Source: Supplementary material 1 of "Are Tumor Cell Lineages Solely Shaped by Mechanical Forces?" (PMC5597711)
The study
The authors film small, isolated, single-layer islets of human colon adenocarcinoma HCT116 cells and compare the layout of the islet and its cell lineages with a computer model of growing, dividing disks. A lineage is all the descendants of one cell present at the start.

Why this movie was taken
It appears to be an example of the experimental recordings used for lineage tracking. Cells express histone H2B fused to mCherry, so nuclei show in fluorescence (grey here); cell outlines are not labelled. No drug treatment is described. Coloured dots were added afterwards to mark tracked cells, apparently one colour per lineage; the paper gives no key for this file, and some colours are absent from the first frame. Single panel, inverted fluorescence microscope, one image every 10 min, printed clock 0 to 1500 min. No scale bar. Whether this is the islet of the paper's figures is not stated.

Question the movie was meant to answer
How are the descendants of individual starting cells arranged within the islet over time, and what happens to the islet's overall shape?

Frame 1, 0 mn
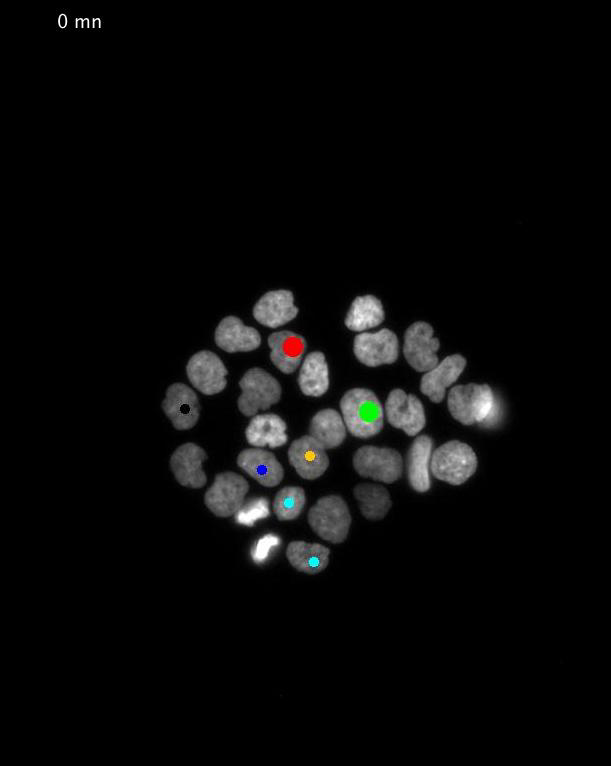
These are HCT116 colon carcinoma cells growing as a small, single-layer epithelial islet of roughly 28 cells. H2B-mCherry sits in the chromatin, so each nucleus stands in for a cell; the dark spaces between nuclei are probably mostly unlabelled cytoplasm, and the true outer edge of the islet is not visible. In such epithelia, cadherin junctions normally hold neighbours together, while each cell grows, rounds up, divides and pushes for room. Sisters start side by side, so a lineage should stay clustered unless motility, neighbour exchange or intervening divisions scatter it. The movie tests how far growth and contact forces alone explain that layout and the islet's outline.

The islet is already proliferating. Most cells are in interphase, with textured, often indented nuclei, while at the lower margin two compact, very bright chromatin plates face each other, a cell in late anaphase or telophase delivering its daughters along the edge. A bright, blurred body at the opposite flank lies out of focus, perhaps a rounded mitotic or dying cell. The islet is slightly elongated. Tracked cells sit both inside and at the rim; two already share a marker, possibly sisters from an earlier division, though this frame cannot show it.

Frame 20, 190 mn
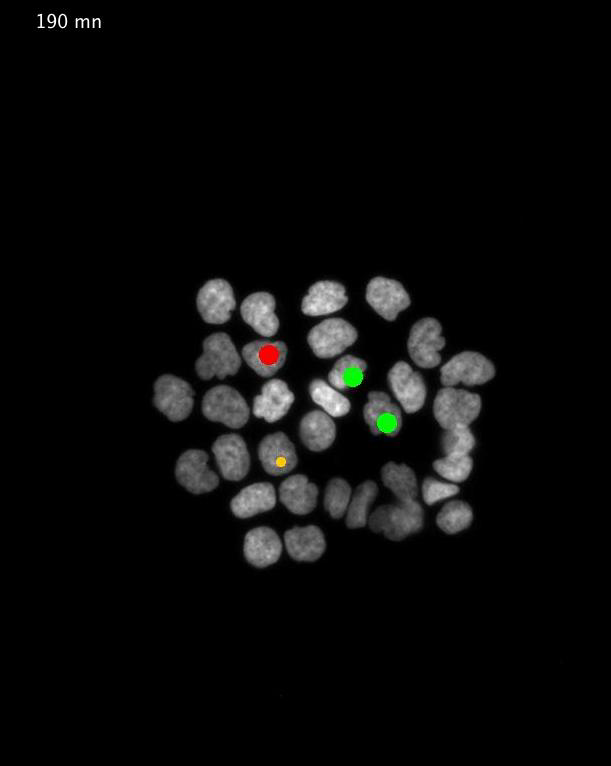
The islet is in a burst of proliferation concentrated in its centre and one flank: about five cells divide between 60 and 130 min, raising the count to roughly 33. The large tracked central cell runs the clearest sequence: its chromatin is still interphase at 60 min, condensed into threads by 100, split into two compact masses by 120-130 and decondensing by 160. Its daughters are now about a nucleus-width apart, probably re-spreading after cytokinesis, with no nucleus between them. A tracked flank cell also divides, by 100 min, but only one daughter keeps a marker afterwards. The anaphase pair from the start and the two same-marker cells at the lower margin remain close, so lineages are still cohesive.

The nuclear field gains about 15% in area, nearly in step with cell number, as upper cells move outward; overlapping nuclei near the flank divisions still suggest local crowding. The nucleus-free patch beside them is probably cytoplasm. The bright flank body leaves without daughters. A similar compact, blurred body lies over that patch by 120 min and outside the lower margin at 150, so it is probably one shed cell drifting above the layer. Markers come and go, so a missing one does not mean a lost cell.

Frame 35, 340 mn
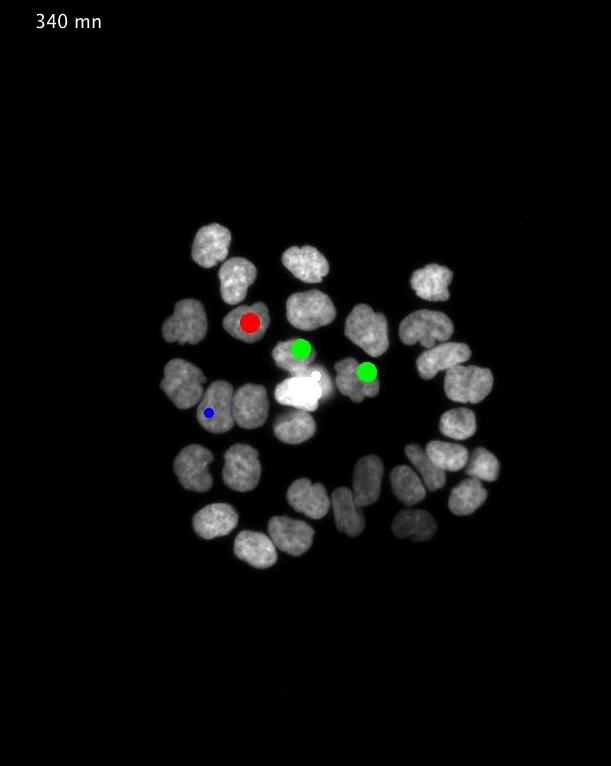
The islet is rearranging and spreading rather than dividing: I count about 34 cells, nearly unchanged, and no cell clearly completes mitosis. The nuclear field grows taller at almost constant width, becoming rounder. Cells at the upper edge move outward, and the overlapping nuclei on the lower flank separate, so newborn cells are probably re-spreading and relieving local crowding.

Crowding now builds near the centre. Two untwinned nuclei, apart at 260 min, are brighter and side by side by 290 and overlap by 340. Their smooth, blurred glow suggests nuclei squeezed together or rising out of the plane, but early mitosis or death remains possible, since neither chromosome plates nor fragments are visible. The cell marked alone at 190 min slides into the place one of them left, a true neighbour exchange.

The central same-marker pair draws together until about 260 min, then is slightly farther apart than at the start. This lineage stays local but is not rigidly joined.

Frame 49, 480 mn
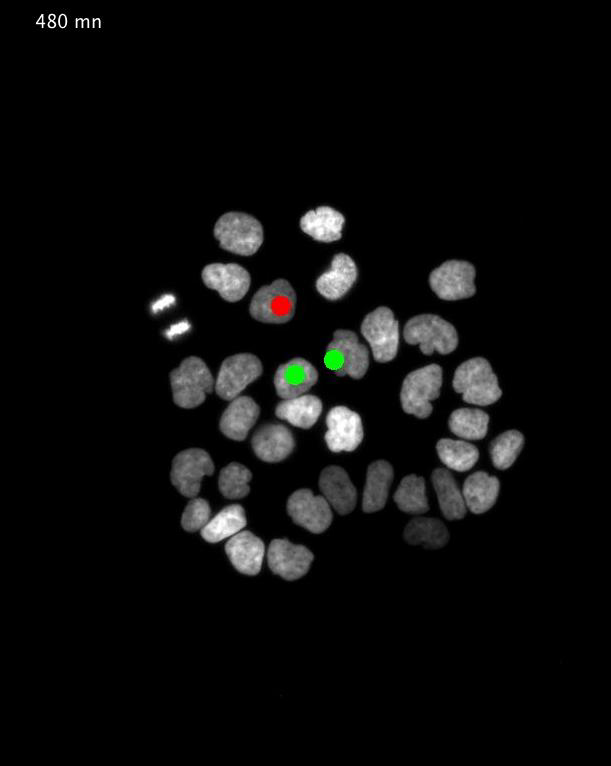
The islet resumes dividing and relieves its central crowding. The overlapping bright pair separates by 370 min into two nuclei with ordinary interphase texture, neither condensed nor fragmented, so the brightness suggests squeezing or stacking rather than mitosis or death. The cells probably slid back into the monolayer.

Two cells then enter mitosis. On the lower flank, one condenses its chromatin at 390 min, aligns a plate by 410 and has segregated it by 420; its small daughters have reformed nuclei by 460 and stay close. A cell at the opposite flank's outer rim moves outward, is in prometaphase at 460 and in anaphase now. Its chromosomes separate obliquely to the margin, so one daughter starts farther out than the other, and both widening the rim and stacking inward remain possible.

The count rises from about 34 to 36, while the nuclear field enlarges in both directions and stays nearly round. The central same-marker pair draws together by 410 min, then loosens, still without a nucleus between them: cohesive but mobile.

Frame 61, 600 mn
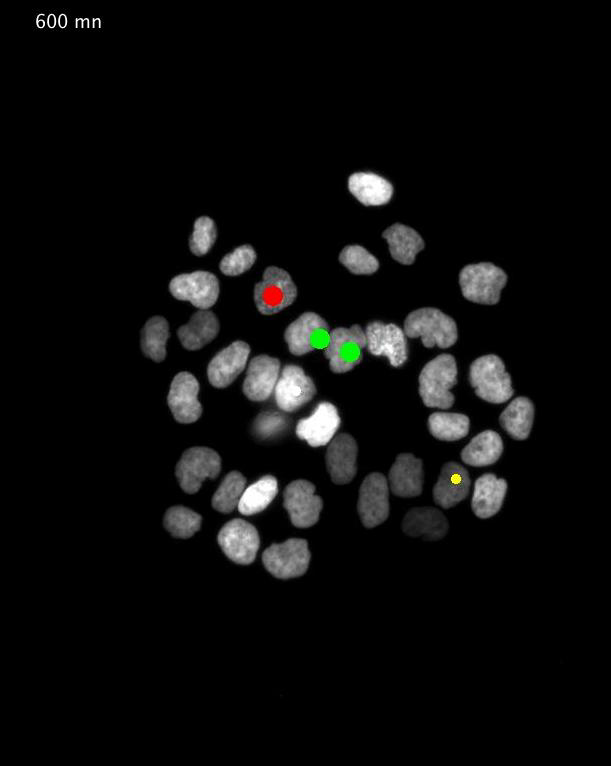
The islet proliferates at its upper margin. Two cells divide there in quick succession: one has an interphase-looking nucleus at 480 min, a metaphase plate by 500 and separated chromosomes by 510, and its neighbour follows about 50 min later. The count reaches about 38. Another upper rim cell moves outward, so the nuclear field advances there while the lower edge barely moves.

Division axis does not fix where sisters settle. The pair in anaphase at 480 min turns from oblique to nearly radial by 550, leaving one sister at the rim and one inward. The next pair turns the opposite way, from radial to roughly along the edge. Neighbour pressure, motility or re-spreading could each turn them.

A central cell probably enters mitosis: its chromatin condenses into a bright C-shape at 540 min, and from 550 it is blurred out of focus beside a bright neighbour and stays so. Mitotic rounding or crowding has probably lifted it out of the plane; extrusion remains possible, though it does not fragment.

The central same-marker pair drifts upward together and is now nearly touching. The chromatin of the cell next to it has turned granular, probably entering prophase.

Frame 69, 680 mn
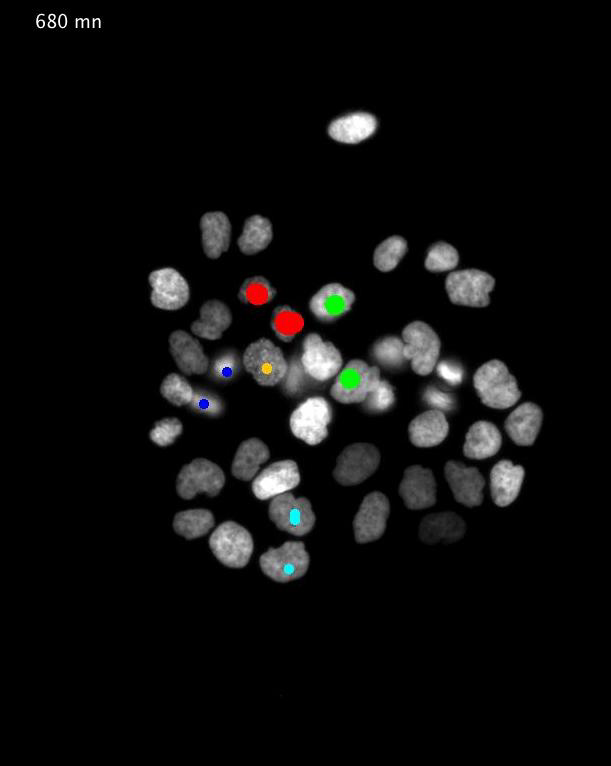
The islet undergoes a burst of division across its middle: five cells divide, raising the count from about 38 to 43. The suspected prophase beside the central same-marker pair is confirmed, reaching anaphase by 630 min. A marked upper cell follows at 640, a flank rim cell at 650, its inward neighbour by 670, and a cell on the opposite flank is in anaphase now. Condensation to segregation takes roughly 30-40 min. Several daughters look blurred, probably because mitotic rounding lifts chromatin out of the plane.

Crowding now loosens a lineage: the central pair's spacing nearly doubles as one sister moves up and the other down, and a bright neighbour slides upward into the edge of the gap. Pushing from nearby divisions could do this, but so could motility. The out-of-focus central body moves up, elongates at 640-650 min and does not fragment. That fits a slow mitosis out of the plane better than death, although no sharp chromosome plates are visible.

The uppermost cell moves well ahead of the islet while the lower margin barely shifts. This one-cell advance looks more like active migration than growth pressure, though its contacts are invisible.

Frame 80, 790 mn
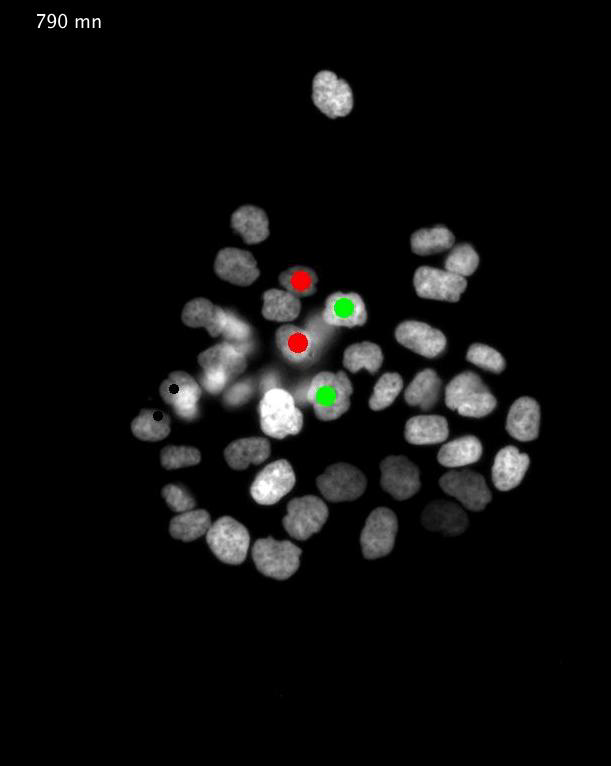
The islet keeps dividing faster than it spreads. Four cells divide in the centre and on one flank, bringing the count to about 47, while the main nuclear field hardly enlarges. The marked granular cell segregates its chromatin by 720 min, an upper flank cell by 730, a lower flank cell by 750 and a central cell by 770. Overlapping, blurred nuclei now fill that flank, so crowding has probably pushed some cells out of the plane. The long-blurred central body resolves into two diverging blurs by 730 min, on either side of the very bright nucleus, so it has probably divided out of the plane. On the opposite flank a blurred newborn comes back into focus, supporting temporary lifting by mitotic rounding.

Divisions now wedge relatives apart. The bright neighbour in the central pair's gap divides there, leaving blurred chromatin between the two, whose spacing grows slightly. One upper flank daughter re-forms its nucleus at the edge of the gap in another same-marker pair, which also widens. The lower flank sisters instead settle along the margin.

The leading cell moves farther away and its nucleus turns outward, favouring active migration.

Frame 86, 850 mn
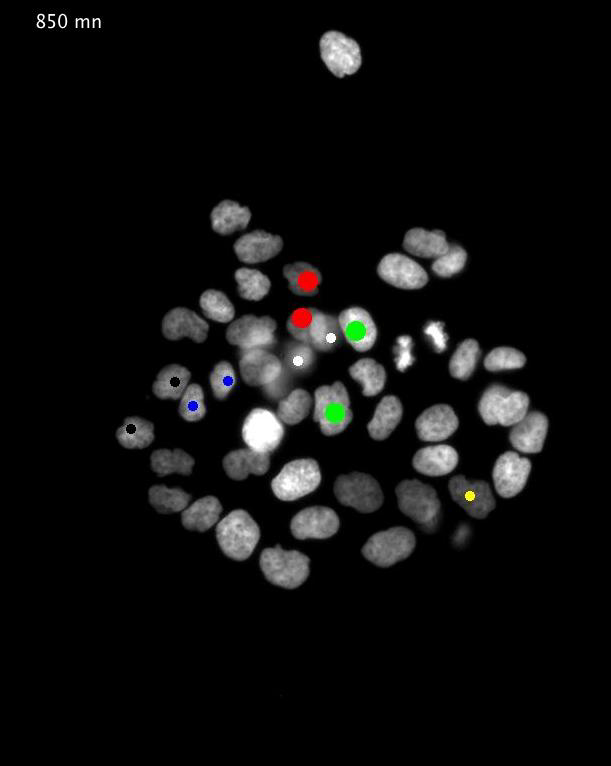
The islet relieves crowding on one flank while starting two new divisions on the other, for about 48 cells. On the crowded flank, blurred newborn nuclei come back into focus and part, and a rim cell shifts outward: probably daughters re-spreading into the monolayer after mitotic rounding. In the centre, one of the two long-blurred bodies sharpens by 840 min into an ordinary interphase nucleus beside the lower sister of the central pair, so that cell survived its time out of the plane.

Opposite, an inner cell condenses its chromatin at 820 min and forms an edge-on plate by 830. At 840 the chromosomes form a ring-like rosette, then separate in the plane by 850, so the spindle probably tipped and righted itself before anaphase. A faint lower cell forms a plate by 840 and seems to segregate now, one sister partly hidden behind a neighbour.

Lineage separation proves reversible. The nucleus wedged beside the upper same-marker pair slides outward, and that pair draws together. The central pair stays apart, with the divided neighbour's daughters sharpening nearby.

The very bright central nucleus becomes smooth and round; mitotic entry or death are both possible. The leading cell advances another nuclear length, probably migrating.

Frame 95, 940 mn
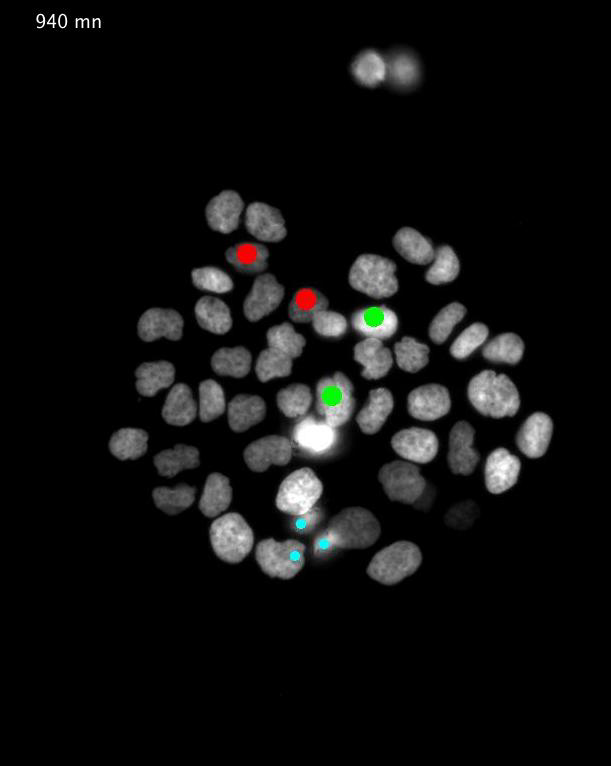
The islet unstacks its crowded centre, reaching about 51 cells while its nuclear field grows only about 4%. Blurred newborn nuclei sharpen and spread into the monolayer; two same-marker nuclei overlapping at 860 min are a nuclear length apart by 910, and the second long-blurred central body also returns to focus by then. The upper same-marker pair nearly doubles its spacing after 910, one sister sliding toward the upper flank, so its cohesion was brief. The central pair stays apart.

The leading cell advances until about 880 min, turns granular at 900, then condenses fully as it jumps a nuclear length back toward the islet within 10 min. Mitotic rounding probably retracts its spread front while trailing attachments hold. By 940 its daughters lie side by side, one in focus and one blurred, so they probably separated partly out of the plane.

The upper of the two same-marker lower cells forms a plate by 920 and segregates by 940. That lineage now has three marked cells: two newborns and the older relative below.

The very bright central nucleus condenses into a mass with projecting arms at 870 min, a bar at 880, then blurs and shows two masses at 910. This fits mitosis out of the plane, probably an irregular one; the specks beside it leave death possible.

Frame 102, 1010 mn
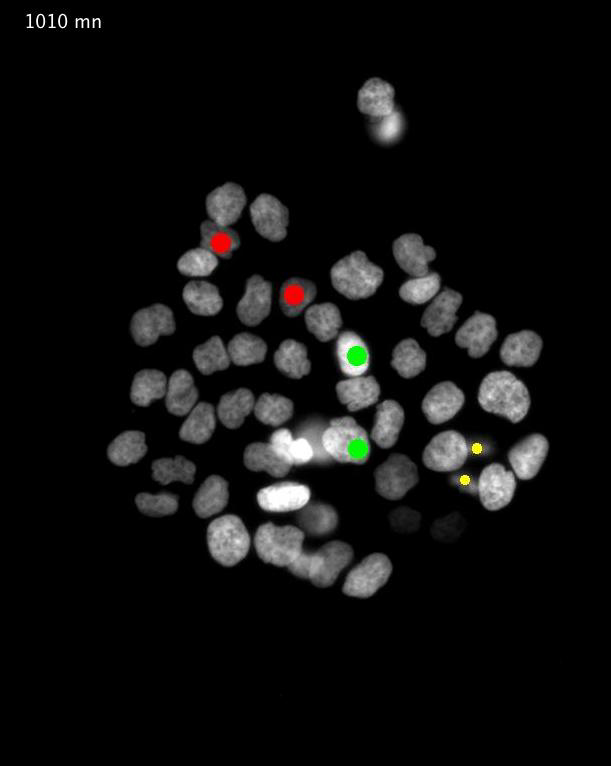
The islet keeps dividing, for about 52 cells, and its very bright central cell probably completes an irregular division. By 980 min its chromatin resolves into two smooth, unequal, joined lumps, with a blurred body beside them next to the lower cell of the central pair. After the condensation and splitting seen earlier, one lobed daughter and one lifted out of focus fit best; death cannot yet be excluded. The nucleus below brightens, smooths and elongates: squeezing, early mitosis or death are all possible.

On one flank, a faint tracked nucleus turns granular by 980 min, condenses further by 990 and has split by 1000; its blurred daughters now lie squeezed between neighbours. Below, two equally faint nuclei sit clear of their neighbour, confirming the division suspected at 850 min. The lower lineage's two newborns re-form nuclei.

The detached leading cell's daughters turn from across its path to along it and drift back toward the islet, one decondensing first. They are probably still rounded and weakly attached.

The central pair shifts downward together, its lower sister passing the lobed bright nucleus, but another nucleus still separates them. The upper pair widens slightly.

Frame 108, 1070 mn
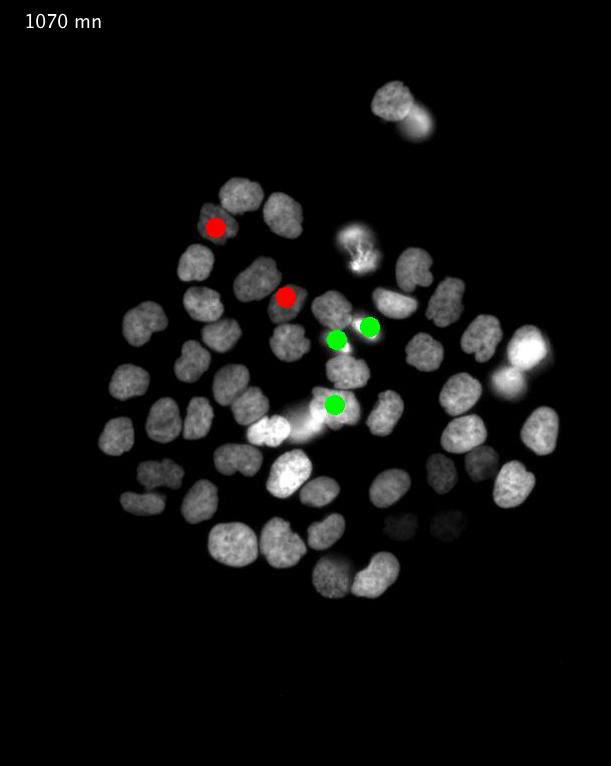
The islet divides again across its upper half and one flank: three cells bring the count to about 55, while the nuclear field grows only about 4%. The upper cell of the central lineage blurs as it rounds by 1030 min, forms an edge-on plate by 1040 and segregates across its line to its sister by 1060. The lineage now has three marked cells; the lower one has moved closer, but an unrelated nucleus still lies between. A flank cell reaches anaphase by 1060, and one daughter probably overlies a rim neighbour. An upper cell is now in anaphase, with chromatin strands between its masses: trailing arms or a bridge. At the lower margin another nucleus has just turned granular, probably entering prophase.

Elsewhere, squeezed newborns sharpen and settle side by side. Of the three marked lower cells, the two newborns have small nuclei and their older relative a large one, and all three remain close.

The elongated bright nucleus below the lobed one regains interphase texture, arguing against mitosis or death. The very bright cell's joined lumps also begin to show texture, while the body beside them stays blurred. The detached daughters rotate but no longer approach the islet.

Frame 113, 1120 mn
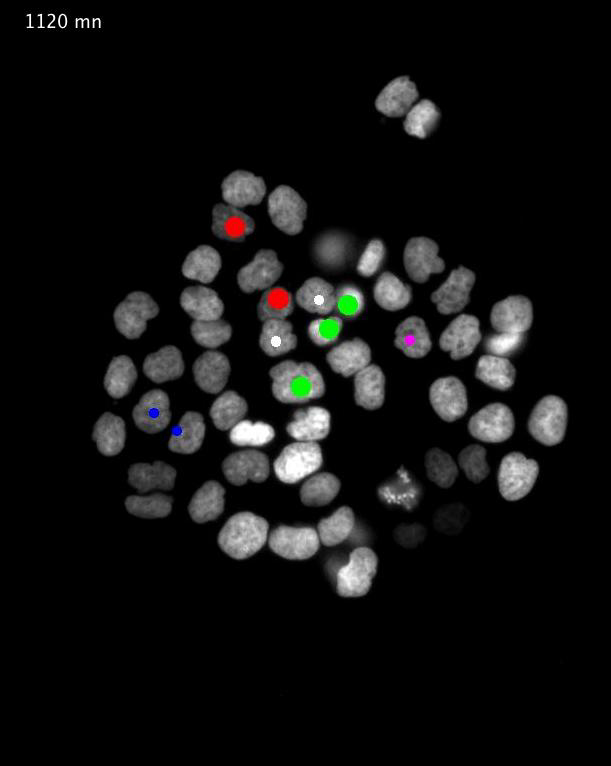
The islet mainly resettles after its last divisions while one cell divides out of the plane and another enters mitosis. The upper anaphase cell separates fully by 1080 min: its chromatin strands disappear, so no lasting bridge is visible, and its daughters turn side by side, one still out of focus. On the flank, the hidden daughter emerges between its sister and the rim neighbour, confirming the overlap.

The central lineage begins to regroup. Its two newborn nuclei re-form while the lower relative slides toward them and the unrelated nucleus between them moves aside, clearing the direct gap without much shortening it. Neighbour exchange can therefore reopen contact.

At the lower margin, the cell in prophase at 1070 min becomes a blurred streak by 1080, then patches either side of a neighbour, probably its two lifted daughters. A lower-flank nucleus turns granular by 1110 and is in prometaphase now.

The blurred body beside the bright lumps returns to focus by 1090 as an equally bright interphase nucleus. Three very bright nuclei now lie where two did, so the very bright cell did divide, leaving one bilobed daughter. Both detached daughters now look interphase but have not rejoined the islet.

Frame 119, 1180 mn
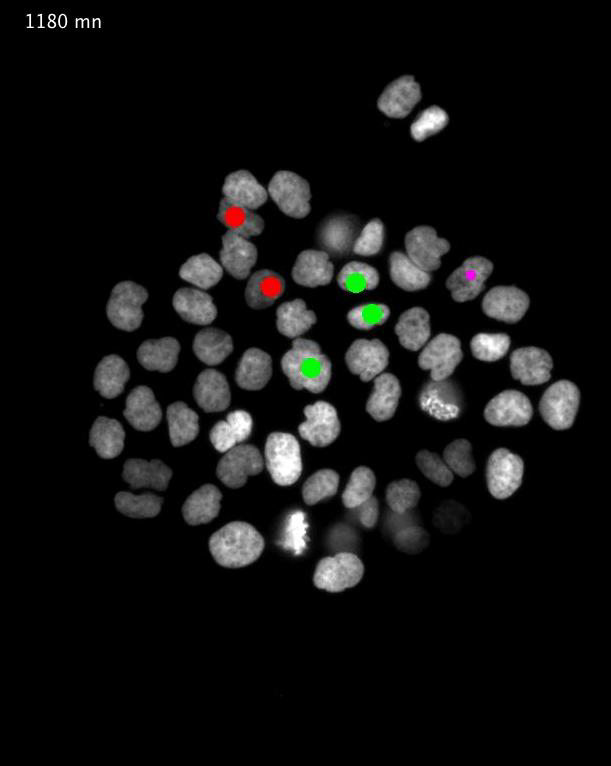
The islet divides along its lower side and loosens its crowded outer flank, reaching about 58 nuclei. The lower-flank prometaphase cell divides by about 1150 min; one daughter re-forms a sharp nucleus while the other stays blurred beneath it, so they probably separated partly out of the plane. The out-of-plane division at the lower margin gains support: one patch sharpens into a small nucleus, the other stays blurred.

The large nucleus in the three-cell lower lineage turns granular by 1160 and forms an edge-on plate now. This is the older relative, whose sister branch divided at 940, so related branches enter mitosis about 4 h apart. An inner flank cell compacts its nucleus, then shows condensed chromosomes now.

The stacked flank nuclei part as the rim neighbour moves outward. The bilobed daughter of the very bright cell shows interphase texture, as its sister does, so both have survived so far. The central lineage's daughters move away from their lower relative, so the regrouping did not last.

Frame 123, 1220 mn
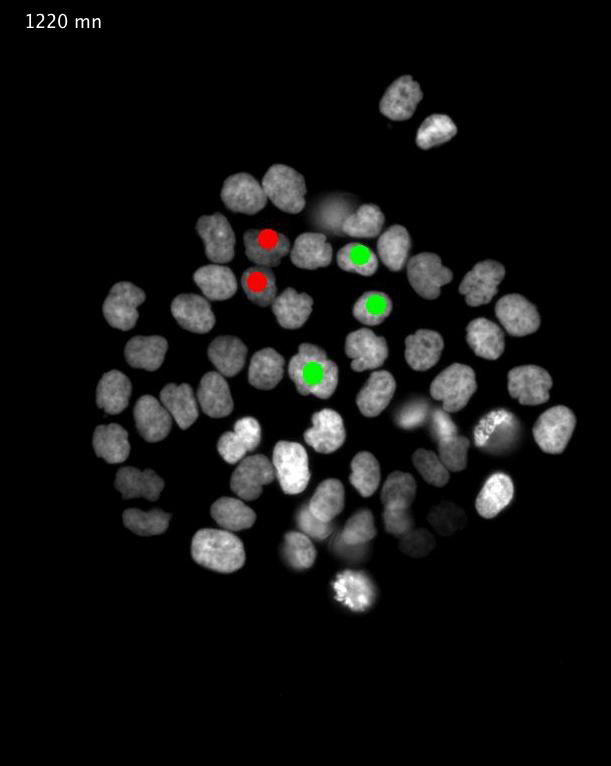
The islet keeps dividing along its lower side and one flank, reaching about 60 nuclei while its nuclear field grows about 4%, keeping pace. The large lower nucleus segregates its plate by 1190 min and its daughters re-form nuclei by 1220, one overlapping a neighbour. Matching markers on these sisters and two nearby interphase nuclei show a four-cell lineage, built from two relatives already side by side at the start. The inner flank cell holds a plate for at least 10 min, segregates by 1210, and its daughters then blur and tilt, probably lying partly out of the plane. A lower rim cell becomes granular at 1200 and is in apparent prometaphase now; an outer flank cell has just condensed its chromatin.

The upper same-marker pair regroups: the nucleus between them slides outward while the upper sister moves inward, nearly halving their spacing. This neighbour exchange again reverses a separation. The central lineage instead stretches, its newborns moving apart, probably re-spreading, while the lower relative stays almost still.

